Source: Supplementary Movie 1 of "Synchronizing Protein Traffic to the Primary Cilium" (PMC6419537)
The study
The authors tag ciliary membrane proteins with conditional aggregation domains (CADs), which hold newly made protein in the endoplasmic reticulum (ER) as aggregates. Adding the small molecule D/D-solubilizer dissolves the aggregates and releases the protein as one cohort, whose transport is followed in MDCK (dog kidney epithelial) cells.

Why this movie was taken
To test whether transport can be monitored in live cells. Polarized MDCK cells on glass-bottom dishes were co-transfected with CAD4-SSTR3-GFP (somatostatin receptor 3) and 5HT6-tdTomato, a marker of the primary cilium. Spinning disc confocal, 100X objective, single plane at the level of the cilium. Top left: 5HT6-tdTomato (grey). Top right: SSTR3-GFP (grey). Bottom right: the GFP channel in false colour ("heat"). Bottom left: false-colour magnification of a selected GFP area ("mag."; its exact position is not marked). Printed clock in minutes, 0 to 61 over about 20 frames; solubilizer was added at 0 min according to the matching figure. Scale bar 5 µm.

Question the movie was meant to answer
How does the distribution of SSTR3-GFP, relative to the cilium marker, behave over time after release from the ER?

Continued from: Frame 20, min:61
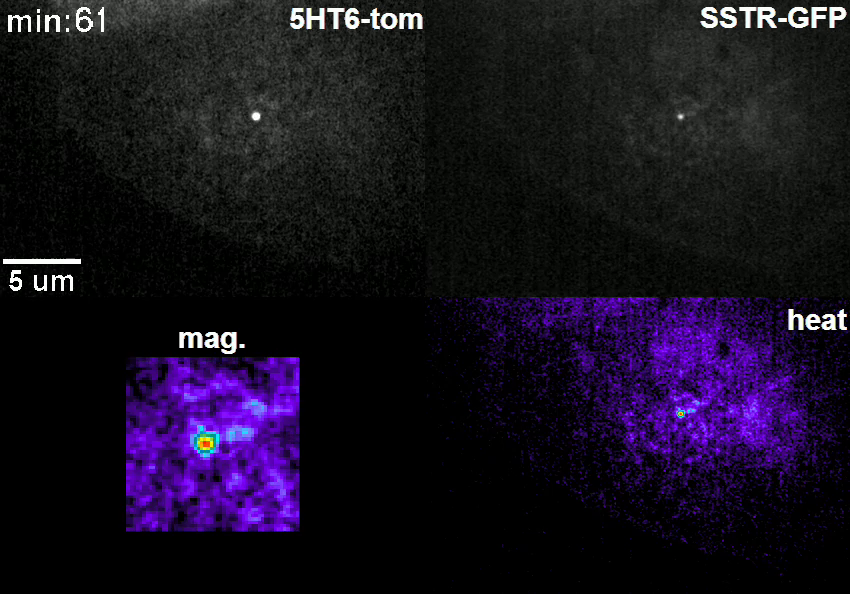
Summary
In this system, CAD aggregates hold SSTR3 in the ER until solubilizer frees it to travel, normally through the Golgi, to the gated ciliary membrane. At 0 min the cell already had a 5HT6-tdTomato-positive cilium with at most a trace of SSTR3, while SSTR3-GFP lay in mottling and clumps in the cell body. Summed over the cilium, GFP did not change from 0 to 12 min; the distinct spot at 12 mostly reflects the 5HT6 rod becoming a compact dot. A small rise came at 15 to 18 min, and the spot moved with 5HT6. Ciliary SSTR3 stepped up by about a third at 30, paused to 43, then rose most, reaching at 55 to 58 two and a half to three times its 18 to 24 min level while 5HT6 changed little. It dimmed slightly at 61. The cell-body clumps faded progressively after 15 min, together with 5HT6 puncta, so focus contributed. When the plane apparently dropped at 52, the haze returned but the bright clumps largely did not, which suggests that they had dispersed. Considerable receptor remained outside the cilium, and the clumps were never identified as ER, Golgi or carriers.

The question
SSTR3 went from a bare trace at the cilium to a persistent pool there over the hour after release. The movie answers this clearly for one cell: 0 to 12 min show only a trace, 18 min a small amount, 30 to 43 more, and 52 to 61 the strongest signal on the 5HT6 dot. The shared movement supports true ciliary location; the remaining offset between the two signals matches a drift between the channels. It only partly answers how transport proceeds. One plane, a tilting cilium and changing focus prevent exact rates or a secure plateau, and neither the ER-to-Golgi route nor entry through the gate was resolved. Without an untreated cell, dependence on solubilizer is not shown.

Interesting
SSTR3 gathered beside the cilium in structures of more than one kind. A spot at 12 and 15 min and the farther wisp at 61 also carried 5HT6, while the streak at 40 and the nearer wisp at 61 did not clearly do so; the patch at 52 had at most weak 5HT6. These could be shared apical membrane or endosomes, and carriers holding mainly SSTR3. Their presence is fairly certain, their identity is not. Rapid z-stacks with basal body, Rab11 and Rab8 markers would help.

Ciliary SSTR3 seemed to arrive in steps, small at 15 to 18 and 30 min, larger after 43. The trace present from time zero might be leaked receptor or bleed-through, and the late rise the bulk of the cohort. Confidence is moderate that most arrived late, low that the steps are real, because focus shifts single time points. Volume measurements in many cells, with untreated and brefeldin A controls, would test it.

The 5HT6 rod at 0 min became a compact dot by 12, stretched slightly at 21 to 27 and was round at 43 and 61. The cilium probably turned more upright, although a different optical section could contribute. Confidence is moderate. Volume imaging with an axoneme marker, with vehicle and solubilizer, would show whether it reorients and whether treatment matters.

